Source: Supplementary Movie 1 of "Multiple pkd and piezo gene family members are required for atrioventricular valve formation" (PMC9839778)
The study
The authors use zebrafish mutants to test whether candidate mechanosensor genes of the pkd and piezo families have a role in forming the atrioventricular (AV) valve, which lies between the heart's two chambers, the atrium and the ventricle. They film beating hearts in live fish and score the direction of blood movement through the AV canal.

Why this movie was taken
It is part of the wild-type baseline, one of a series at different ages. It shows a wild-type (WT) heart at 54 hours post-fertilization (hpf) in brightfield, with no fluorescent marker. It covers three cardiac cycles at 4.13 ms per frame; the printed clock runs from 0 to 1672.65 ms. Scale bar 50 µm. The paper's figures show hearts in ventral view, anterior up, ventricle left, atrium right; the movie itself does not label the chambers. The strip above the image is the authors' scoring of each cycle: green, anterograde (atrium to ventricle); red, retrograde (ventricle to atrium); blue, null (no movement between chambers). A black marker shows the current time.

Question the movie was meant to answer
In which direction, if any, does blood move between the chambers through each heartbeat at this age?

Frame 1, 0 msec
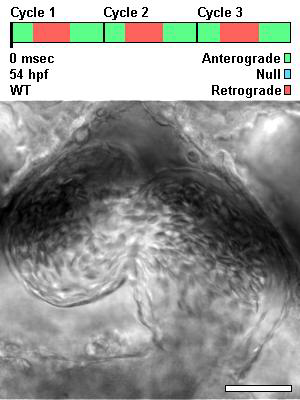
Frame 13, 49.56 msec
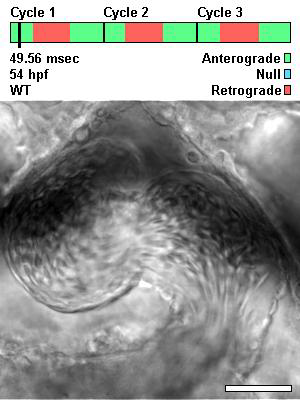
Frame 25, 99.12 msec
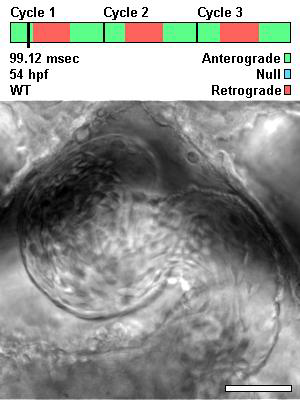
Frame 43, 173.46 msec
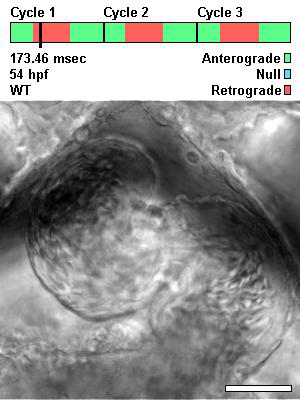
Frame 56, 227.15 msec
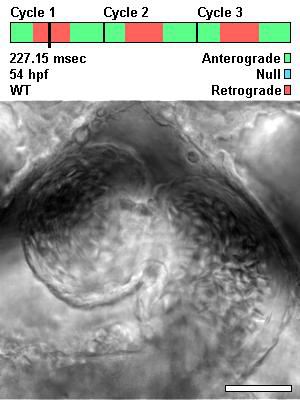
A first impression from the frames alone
The canal moves at speeds close to those of the slower blood, so flow past its endocardium differs from flow seen in the image. Frames show the lower lip swinging about 35-40 µm per beat. From my earlier measurements it moves about 20 µm atrium-ward in roughly 50 ms (frames 13-25) and about 17 µm ventricle-ward in roughly 54 ms (frames 43-56), or 0.3-0.4 mm/s. Ventricular cells used to support early reversal moved at only 0.2-0.5 mm/s. The canal moves against the blood in both phases, so flow relative to the canal wall is probably faster in each direction than the image suggests. Around the switches, a moving canal passing near-still blood could also shift the apparent time of reversal. Endocardial shear depends on this relative velocity. The effect on scoring and sensing is inference.

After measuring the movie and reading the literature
The heart canal swings against the blood
In one 54-hour zebrafish heart the canal between the chambers swings about 50 µm per beat against the blood in the fast phases of 3 of 3 beats, which raises the blood's speed relative to the canal; in chamber-side blood on the ventricular side this changes the timing of reversal by about a frame or less when the sampling moves with the canal, but inside the canal the timing could not be measured.

First, what is missing. The full test, rescoring each phase inside the canal in the canal's own frame, could not be done: between frames 34 and 72 the canal shows mainly tissue and no reliable cells. Shear was not measured. The large speed correction found in this heart did not repeat in four others.

What is seen is that the lower lip of the canal moves toward the atrium while blood goes to the ventricle, and back while blood is driven to the atrium, in 3 of 3 cycles. It travels about 50 µm, more than the reader estimated, at 0.42-0.45 and 0.30-0.36 mm/s in the stated windows. Background points move at most a few pixels, so this is not drift.

Subtracting lip velocity raises ventricular-side retrograde speed by 38-43% (51-64% in lab-fixed windows) and early anterograde by 67-87%; the upper-canal jet rises 21-29%. Relative speed is therefore higher, as the reader argued. But the 0.2-0.5 mm/s yardstick is chamber bulk. Just ventricular of the canal, cells move 1.3-2.6 mm/s in 17 of 18 values, and roughly 3-4.5 at the mouth late in the phase, so the lip is slow compared with blood near it.

Timing evidence is mixed. In windows moving with the lip on the ventricular side, onset shifts 0.3 frame and end 0.7-0.9, in 3/3 cycles, because lip and blood reverse within about three frames of each other. Lab-fixed windows shift up to 3.4 frames (14 ms). On the atrial side the end shifts about one frame, but the onset shifts nine frames in one cycle and has no lab-frame value in two. I suspect the emptying atrial wall, untested. A timing effect is thus not supported on the ventricular side and unresolved on the atrial side and in the canal.

Across four other hearts the lip moves atrium-ward in anterograde frames in 4/4 and ventricle-ward in retrograde frames in 3/4, but in all three with a null phase its mean return is fastest during the null. Opposition in both phases is therefore claimed only for this heart. AV-plane displacement by chamber contraction is the likely cause, inferred.

The source paper scores only time per direction (Figs 1g, 2e), yet its Fig. S1 shows the canal shifting between atrial diastole and systole at 78 hpf, n=20. A 2009 zebrafish study already moved its scoring region with the valve plane, and moving-wall models compute shear against moving endocardium. What is left is a set of numbers for one embryo.

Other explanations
(a) Canal motion materially distorts the scored reversal time: ~15%. For: lab-fixed windows shift up to 3.4 frames; atrial onset shifts 9 frames in cycle 1 and is undefined in the lab frame in two others. Against: co-moving ventricular windows shift 0.3-0.9 frame, 3/3 cycles. My reading that the atrial onset is contaminated by the emptying atrium and its wall was not tested. (b) Apparent retrograde flow is only the canal sweeping past still blood: ~5%. Against: ventricular-side cells move atrium-ward in the lab frame, 3/3 cycles, and near the canal at about 1 mm/s or more. Left open: canal nearly cell-free in frames 34-72, so partial closure early in the red phase is possible. (c) Fish drift or tracking artefact: ~1%. (d) PIV directly above the lip follows wall: true, so not used.

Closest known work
Nearest: PMC2773122 (PLoS Biol 2009; opened, passages). Zebrafish transvalvular flow was scored frame by frame in a region that "moved with the valve plane during the cardiac cycle". Same: canal motion recognised and followed when scoring. Differs: subtraction of wall velocity is not stated and no lip speed is given in the passages. PMC3751826 (2013; opened, passages): moving-domain CFD with measured endocardial motion and no-slip, so AV shear is already computed against a moving wall; no lip-versus-blood timing in the passages. PMC5769631 (2017; opened, passages): 33-48 hpf AV-canal flow model with moving wall and explicit red cells. PMC3790852 (abstract; opened but search empty): shear measurement needing wall location; use of wall velocity unknown to me. Abstracts only: PMC5534092, PMC7052588 (AV-plane displacement in mammals); PMC7860907, PMC4332442 (valve tracking in MRI). Left as new: the lip speeds, the phase relation and the size of the correction in one 54 hpf heart.

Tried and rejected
Not run or not possible: rescoring the authors' labels inside the canal (no reliable cells there in frames 34-72); wall shear; upper-lip tracking; switch times in the other movies. Rejected: PIV just above the lip or mid canal without background removal, which follows wall; atrial onset times, variable or undefined; upper-canal end times, inconsistent; two landmarks in the first drift control were misplaced and one sat on the scale bar, so it was repeated. Canal swing declining with age: one fish per age and genotype, not claimed. The 3.0-4.5 mm/s values are moderate correlations and approximate.

